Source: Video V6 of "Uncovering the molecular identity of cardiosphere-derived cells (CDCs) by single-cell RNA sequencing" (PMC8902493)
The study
The authors characterise cardiosphere-derived cells (CDCs), grown from human heart biopsies, and compare them with other cardiac cell types such as cardiac fibroblasts (CFs). They also test what extracellular vesicles (EVs) released by CDCs and CFs from infants and adults do to other cells.

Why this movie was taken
It is probably one of six movies of the endothelial scratch assay. Primary human endothelial cells are treated with mitomycin C to prevent proliferation, the cell layer is scratched, and the cell-free gap is followed for 48 h. The six conditions are normal growth medium (positive control), serum-free medium (negative control), and serum-free medium with infant or adult CDC-EVs or CF-EVs; which one is shown here is not stated. Single grey panel of transmitted-light type, with no fluorescent marker described. The printed clock runs from day 0, 1:00 to day 2, 0:00. The scale bar appears to be labelled 400 µm.

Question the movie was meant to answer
How do the endothelial cells bordering the scratch behave over two days, and does the cell-free area change?

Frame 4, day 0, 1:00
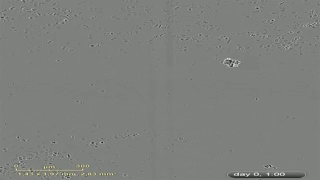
Two sheets of primary human endothelial cells face each other across a fresh scratch, and the movie asks whether they can move in to cover it. In a vessel, these cells form a monolayer joined by VE-cadherin junctions and anchored to matrix through integrins. In other endothelial scratch assays, losing neighbours frees the border cells to polarise, extend Rac-driven lamellipodia and pull followers along, while growth factors such as VEGF and FGF sustain the movement. Mitomycin C crosslinks DNA and blocks division, so any closure here should come mainly from migration and spreading. The medium tests how much support that movement gets: full growth factors, none, or vesicles from CDCs or fibroblasts, though which one applies here is not stated.

At one hour, the gap is wide open, probably over half a millimetre across. Textured cells lie along the upper side and more sparsely along the lower side, where the border is hard to trace toward the right. The flat cells give little contrast, so their junctions and lamellipodia cannot be resolved, and no advance can be judged yet. Scattered specks within the gap could be stray cells or debris. The bright clump near the upper border is probably cells torn loose and balled up by the scratch.

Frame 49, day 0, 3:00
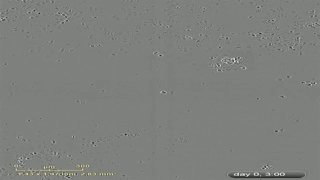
The clump of cells lying in the gap is reattaching and spreading, while the two sheets have not clearly advanced. At one hour it was a compact, highly refractile mass. It loosened over the next hour, and by three hours it is a flatter patch about twice as wide, with separate cell-like bodies around its rim. This supports the idea that the scratch tore off living cells, although some passive loosening is possible. Spreading like this is typically driven by integrins gripping the substrate while actin pushes the cell margin outward.

Several small groups also appeared in the gap within one hour, one just beyond the upper border and others far from either side. They probably settled from the medium, since border cells could hardly have crawled into mid-gap so quickly and mitomycin C should block division. The group at the right then began to separate and lose brightness, probably as its cells attached. These islands matter for the assay because they can cover bare surface without any migration from the wound edge.

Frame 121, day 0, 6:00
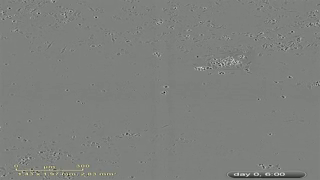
The first upper-border cells are polarising toward the gap by six hours, although neither endothelial sheet has advanced as a front. Two short spindles appear at the left of the border, and another farther along, visible from five hours, also points into open space. Flat leading edges would barely show here, so lamellipodia between them cannot be excluded.

The detached clump changes most. It first spreads a little, then by five hours a short string of bright cells projects from one end along the scratch, making the patch roughly half again as long. Its leading end shifted by several tens of micrometres within an hour, fast for crawling endothelium, so loosely held cells probably slid off or settled there. Much of the clump remains refractile, so loosening and active spreading may both contribute.

Isolated cells also rearrange. A rounded cell appears beside a mid-gap pair by four hours, while a group on the lower side opens into a string. With division blocked, arrival, dispersal or crawling is more likely than proliferation.

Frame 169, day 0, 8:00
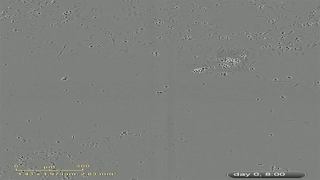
Cells around the detached clump are now attaching and polarising, the clearest sign so far that it spreads actively. By seven hours its refractile core has shortened and become more compact, while thin, elongated cells fan outward along its upper and right margins, more clearly by eight. That radial pattern fits cells gripping the substrate through integrins and extending actin-driven protrusions toward free space; passive loosening would not readily produce it. The string at the other end stays bright and largely separates from the core, so those cells probably remain loosely attached.

At the left of the upper border, one of the short spindles lengthens to roughly 100 µm, pointing into the gap, and a second gap-pointing spindle farther along lengthens too. Several isolated cells on the right and one of the mid-gap pair elongate as well, showing that motile machinery is active in at least some cells. Neither sheet has advanced as a front. A bright cell or small group, probably newly settled, appears in the left gap by seven hours.

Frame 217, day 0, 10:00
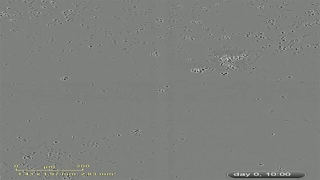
The detached clump keeps dispersing as its cells spread over bare surface, strengthening the case for active spreading. By nine hours its compact refractile core has opened into two arms, and by ten one reaches further along the scratch while the other angles into the gap. Thin cells now lie farther out on the right side. Neighbouring cells probably pull on the substrate and on one another as protrusions extend, drawing the pile apart. The bright string barely moves, so its cells still seem rounded and poorly spread.

Motility elsewhere is less directed. The spindle at the upper border shortens by nine hours and is no longer recognisable by ten, so it was a transient extension rather than the start of an advance; it may have retracted or flattened out of contrast. Near the lower border, a small group shifts roughly 60 µm sideways in two hours and gathers into a star-like cluster. That speed is plausible for crawling endothelium, but the movement does not narrow the gap. Neither sheet has advanced as a front.

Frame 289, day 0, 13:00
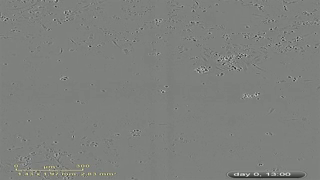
Cells from the detached clump keep crawling outward, and upper-border cells keep sending individual protrusions toward the gap rather than advancing as a front. The clump's refractile core breaks into separate bodies, and by twelve hours a spindle on its right flank, roughly 100 µm long, points into open space. This fits continued polarisation and adhesion. The neighbouring string instead gathers into a compact cluster by thirteen hours, so cell-cell adhesion probably outweighs grip on the substrate there.

Along the upper border, more cells elongate, and one already slanting toward the gap lengthens clearly by thirteen hours, so its polarity has held for several hours. No connected followers can be made out behind it, so it does not act as the leader of a moving sheet. The star-like cluster near the lower border draws into a rounded group without advancing.

Between twelve and thirteen hours, a row of bright cells about 120 µm long appears in the right mid-gap. Settling from the medium is the likeliest source, and its coverage would not count as wound-edge migration.

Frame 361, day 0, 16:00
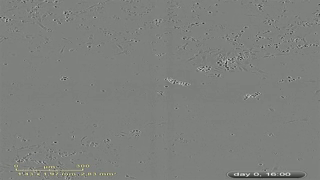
Cells at the clump's flanks continue to spread, while its refractile core contracts again, so the breakup noted at thirteen hours was not steady dispersal. From fourteen hours, thin cells fan toward the upper sheet, and by sixteen some form a long slanting line. The core's lower arm meanwhile draws in, probably because actomyosin tension and cell-cell adhesion outcompete substrate grip there.

In the upper sheet, a border spindle becomes branched by fifteen hours and still is at sixteen, suggesting competing protrusions rather than stable polarity. Cells farther right line up into chains, perhaps keeping contact as they move, but mostly along the border. Neither sheet advances as a front.

Between fifteen and sixteen hours, a bright row about 180 µm long appears in mid-gap. It probably settled from the medium, since crawling or blocked division could hardly produce it so quickly. The earlier row remains refractile after three hours, so arrival there does not guarantee rapid spreading; it could include dead cells or debris.

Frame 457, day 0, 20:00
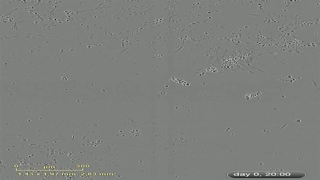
Cells in the detached clump keep flattening and spreading at its edges, while neither wound border advances as a front. The core loses refractility and opens into a looser patch by twenty hours, and spindles on its right flank lengthen into open space, so substrate grip appears to be winning over the tension that drew it in earlier. On the other flank, the slanting line lengthens until nineteen hours, then gives way to a compact group, so that extension was not stable.

Below the neighbouring cluster, a small cell or pair moves roughly 100 µm along the scratch in four hours, fitting active crawling, while the cluster shifts toward the core.

At the upper border, a forked cell resolves into one long curved process toward the gap, suggesting one protrusion became dominant.

The newest mid-gap row shortens by nearly a third within an hour, then holds and stays refractile. Its pieces probably cohere better than they grip the substrate, though passive compaction of dead cells remains possible.

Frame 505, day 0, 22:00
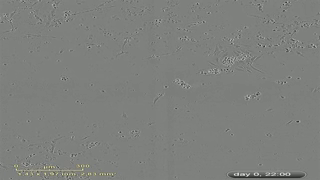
Individual cells keep polarising and crawling across the bare surface, but neither wound border advances as a front. The small cell or pair below the mid-gap row starts to elongate by twenty-one hours and is a spindle about 75 µm long by twenty-two, angled toward the lower border. That supports active crawling, probably with actin extending one end while new adhesions provide grip.

The detached clump stays in a tug-of-war. Thin cells fan out more clearly on both flanks, while its core regains refractility as two compact lobes, so my claim that substrate grip was winning was premature. A row under the core lines up with the neighbouring cluster, forming a string roughly 200 µm long, probably held by cell-cell adhesion.

At the upper border, the long curved process is gone: it separates from the cell body by twenty-one hours and then fades. It either retracted or was a neighbouring cell all along, so one dominant protrusion is doubtful. Further left, a border spindle reaches slightly deeper into the gap.

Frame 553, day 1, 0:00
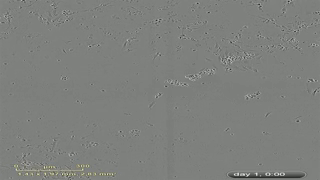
Groups of cells in the gap are rearranging along the scratch, still without narrowing it. The string beside the detached clump breaks from the core, leaving a small piece behind. Its leading end moves roughly 90 µm toward the mid-gap row, most of it in the first hour. Nearby specks stay put, so this is real movement, but the speed is high for crawling endothelium. Cells probably combine traction with release of weak adhesions, though passive sliding is possible. The mid-gap row then lengthens by about a third and turns more parallel to the scratch just after the string arrives beside it. Some of its cells are probably alive, but the string could also have pushed it.

The spindle below it resolves into two bodies, so it was probably a pair; the lower one moves toward the lower border. On the clump's right flank, thin extensions shorten in the second hour. Far along the gap on that side, branched cells become prominent beside a newly appeared bright group, more occupants that did not come from an advancing border.

The left border spindle withdraws its tip, while another cell to its right turns toward the gap. Halfway through, protrusion remains reversible and uncoordinated.

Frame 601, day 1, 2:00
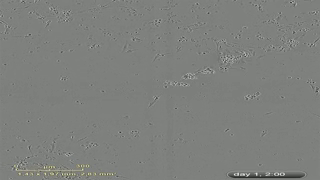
The string beside the detached clump is pulling itself into two compact groups, while neither wound border advances as a front. It necks in the middle within an hour, and by two hours only a thin bridge joins the halves. Cell-cell adhesion and actomyosin tension probably gather cells within each half as the link between them is stretched. Its leading end moves only about 20 µm, far less than the previous 90 µm, so that earlier jump may have been recoil after it broke from the core rather than sustained crawling.

The clump's spreading is also uneven: thin cells lengthen from its flank toward the upper sheet, while those on the gap-facing side shorten or flatten out of contrast.

Below the mid-gap row, the separated pair closes up into a continuous spindle-like shape, suggesting renewed contact. In the right gap, one spindle lengthens, then loses contrast, probably by flattening, as a nearby cell elongates. Motility persists, but without shared direction.

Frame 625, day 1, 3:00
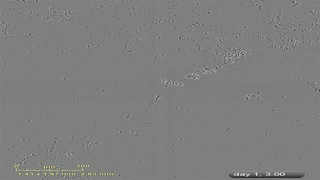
Cell groups in the gap are linking into an interrupted chain from the detached clump toward the mid-gap row, so the split I expected in the string did not continue. Its lead half draws back roughly 20 µm toward the other half, while the small piece beneath the core moves about 30 µm to join them. The row shifts 20-40 µm the opposite way, and a thin strand now spans the space between it and the lead half. This could be a stretched cell contact or a new protrusion; either would let actomyosin pull on neighbouring groups. Nearby specks stay put, arguing against drift.

Thin cells also fan from the core toward the string. Below the row, the spindle-like pair stretches to roughly 120 µm, reaching toward the lower border, while two upper-border cells elongate, mostly along the wound. Elsewhere, a right-gap spindle shortens. Neither border advances as a front, so this remains regrouping rather than closure.

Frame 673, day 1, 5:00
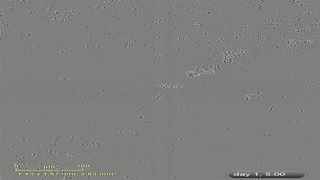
The chain of cell groups in the gap breaks where it seemed to be joining, so the link I described at 3:00 was transient. The thin strand between the string and the mid-gap row is gone by 4:00. The string's two halves instead merge into a compact body roughly 200 µm long, and the row straightens and shifts some 20-30 µm toward the lower border. Contractile cell-cell adhesion probably gathers each group, while the stretched contact between them detached or retracted.

Below the row, the spindle-like pair first lengthens, then resolves into two separate spindles by 5:00, with open space between them. This suggests that traction overcame their contact, though the lower spindle could include a neighbouring cell. In the right gap, one cell rounds up at 4:00 and re-extends to about 70 µm by 5:00, evidence of active shape change.

Thin cells on the clump's upper flank align into a longer arc, while a nearby border process withdraws. Neither border advances as a front.

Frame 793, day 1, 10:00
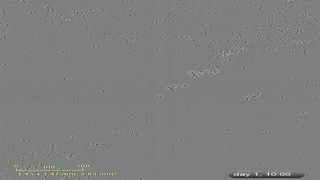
Cells between the detached clump's core and the neighbouring string now form a connection that holds for several hours. Thin processes thicken into several parallel strands by 8:00 and remain through 10:00, unlike the transient strand to the mid-gap row. Elongated cells probably align along the line of pull, their contacts and adhesions sharing actomyosin tension. Meanwhile, the core draws out into a narrower arm, and the string keeps its bulk, so tension has not pulled the groups into one mass. The row shifts back roughly 35 µm toward the string without joining it.

On the clump's gap-facing flank, a low-contrast cell sharpens into a spindle from 6:00 and is bent or forked by 10:00, showing renewed polarisation. Below the row, the upper spindle becomes compact by 6:00 and hardly moves afterwards, probably having lost grip, while its former partner appears to edge toward the lower border.

Upper-border cells lengthen into chains mainly along the wound, so neither border advances as a front.

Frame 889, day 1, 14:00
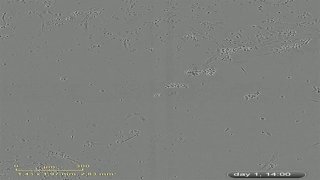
The connection between the detached clump's core and the neighbouring string breaks and re-forms. By 11:00 its strands let go of the core but stay anchored at the string, bending toward the upper sheet. They shorten at 12:00, then extend again and reach the core's corner by 14:00. Tension probably outpulled the contacts at the core, after which the freed ends protruded again. The core draws into a blunt hook and back by roughly 25 µm toward the upper sheet, fitting contraction after release, while a thin process from that sheet extends to the same corner by 14:00.

On the lower side, far to the right, a fan of parallel spindles appears from 11:00, pointing into the gap with a compact group behind it by 13:00. These cells are oriented across the wound, the clearest gap-directed polarity on that side so far, though they come from beyond the field and their source is uncertain.

Farther left, a short cell lengthens from 12:00 into a straight line roughly 150 µm long, joining border cells to a small rounded group. On the clump's gap-facing side, the forked spindle separates into two pieces, so it was probably two cells. At the right of the upper border, a process withdraws and cells gather along the wound. Neither border advances as a front.

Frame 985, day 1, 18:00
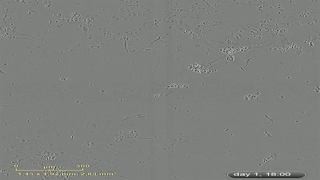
Cells keep breaking and remaking the link between the detached clump's core and the neighbouring string. The parallel strands persist to 15:00 and fade almost completely by 16:00; a thin line then returns by 17:00 and is a distinct single strand at 18:00. Meanwhile the string tilts and gathers its bulk at the end away from the core, leaving a tapered tail, and the core's lower lobe rounds up. Contraction within each group probably overloads their contacts until new protrusions bridge the space again.

On the lower side at the right, the fan of spindles draws into a compact group that moves roughly 50 µm into the gap. Protruding cells in front probably gripped the surface and pulled the group after them. This is directed movement into open space, but by one small group rather than a sheet.

Lone cells remain motile. In the right gap, a compact cell elongates into a spindle of roughly 65 µm, and near the lower border an arched cell or chain straightens into a curve of over 200 µm. Below it, the straight line withdraws by 16:00 and another extends along the scratch by 18:00, so it did not hold as a link to the border. The mid-gap row barely changes, cells at the left of the upper border bunch up, and neither border advances as a front.

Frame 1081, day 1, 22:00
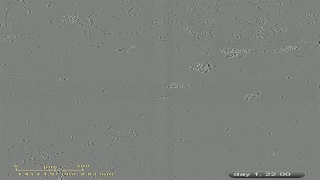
The detached clump's core loses its link to the neighbouring string but becomes better connected to the upper sheet. The strand shortens and bends through 20:00 and is gone by 21:00, while the string gathers into a compact body. Actomyosin contraction probably overcame its weakest contacts, so the strand that re-formed at 18:00 was again temporary. The core's lower lobe flattens against it but still bulges at 22:00, when a slender chain joins the core to the cluster on its other flank. From 19:00, upper-sheet cells elongate into roughly parallel spindles leading toward the core, probably aligned by shared traction or contact guidance.

The compact group on the lower side at the right continues roughly 40 µm farther into the gap, so its advance is sustained. On the clump's gap-facing side, two spindles converge by 20:00, then flatten by 22:00 as a thin process near the string extends toward them. The lower arched line parts at 21:00 into a compact body and a shorter spindle, so it was probably more than one cell, while another process, nearly 200 µm long, angles into the gap from the lower border. At the upper border, a gap-pointing spindle instead retracts into a group lying along the wound. Neither border advances as a front.

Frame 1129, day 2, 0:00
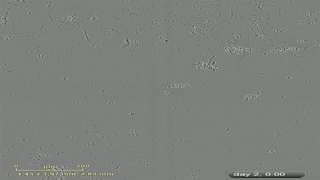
The endothelial cells end two days still changing shape and regrouping, but they have not closed the scratch. The string shifts roughly 30 µm toward the detached clump's core and raises a process that is about 75 µm long by the end, aimed at the core but still short of it. This fits renewed protrusion after the last link failed. The core's lower lobe merges by 23:00, and the core then rounds into a compact wedge, probably through cortical contraction. It keeps its chain to the flank cluster, which now sags.

On the lower side at the right, the compact group moves another 25 µm or so into the gap, still without a sheet behind it. Below the core, the two spindles separate. Near the lower border an arched cell rounds up by 23:00, while the long process there persists, its tip bending along the scratch. At the upper border, a group draws back about 35 µm.

With neither border advancing as a front, motility was present but mostly poorly coordinated. That could reflect weak growth-factor support, sparse cell contacts or mitomycin stress; this movie alone cannot distinguish them or identify the treatment.

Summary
In an endothelial wound, border cells normally need traction, polarity and cell-cell contacts that pull followers along as a sheet; in scratched HUVEC layers, front cells form lamellipodia, followers elongate and the monolayer stays intact (PMC5738342). Here individual cells were motile, but this coordination did not visibly develop. At day 0, 1:00 a wide gap, about 0.6 mm where both borders are visible, separated two sheets, with a detached clump of probably living cells lying in it. From 5:00-6:00, upper-border cells extended gap-pointing spindles, but most retracted or turned along the wound. By 10:00 elongated cells fanned out from the clump, consistent with integrin adhesion and actin-driven protrusion. Further groups appeared in mid-gap at about 13:00 and 16:00, probably settled from the medium, since mitomycin C should block division. Through day 1, the clump and string contracted and repeatedly made and lost links, notably between 3:00 and 5:00 and between 10:00 and 21:00, while the mid-gap row barely changed after 10:00. From 11:00 on day 1 spindles and then a compact group entered from the lower side at the right; the group moved roughly 100 µm into the gap. By day 2, 0:00 the core had drawn back roughly 80 µm toward the upper sheet and joined a neighbouring cluster there, and the gap remained open.

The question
The movie answers this partly. Border cells elongate, protrude, retract and regroup, mostly without shared direction, and neither sheet visibly advances as a front; one small group on the lower side is the exception that keeps moving inward. Comparing day 0, 1:00 with day 1, 0:00 and day 2, 0:00 shows that most of the gap stays uncovered; day 1, 10:00 shows cells linking to one another rather than closing it. The share of the gap with visible cell texture rises from about 4% to 15% over the first day, largely through the detached clump and probable settlers, then falls slightly to 13%. These are lower limits, because flat cell margins have little contrast, and the lower border is indistinct. The assay can show closure: in another movie of the same series (Supplementary file 2) elongated cells cover the whole scratch within about a day, and the same measure rises from 8% to 55% and then 76%. Three further movies (files 3, 5 and 6) gain far less, so poor closure is not unique to this one. That would fit weak growth-factor support, but this layer also starts sparse, and since the conditions are not labelled, the treatment and any EV effect cannot be identified.

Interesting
1. Cells gather into chains and compact groups instead of a sheet, and the clump's spread area shrinks on day 1 after growing on day 0. Contraction and cell-cell adhesion may outweigh substrate grip, or the cells may be starting cord-like organisation. The regrouping is fairly certain; the cause is not. VE-cadherin and paxillin staining, with ROCK inhibition or denser matrix coating, could separate these.

2. Links between groups form and break over hours. They may be contacts overloaded by actomyosin tension, though flattening out of contrast could mimic loss. I am moderately confident that many breaks are real. Membrane and F-actin labels with traction force microscopy would test this.

3. Groups in the gap differ in fate: the mid-gap row shifts and changes length until about 10:00 on day 1, the right-gap group stays refractile and almost unchanged from day 1, 0:00 to day 2, 0:00, and the late lower group travels at roughly 10 µm per hour. The static group could be dead or poorly attached cells, which would bias area measurements. The difference is clear, viability is not. Live/dead dyes, an extra wash and prelabelled border cells would show origin and survival.

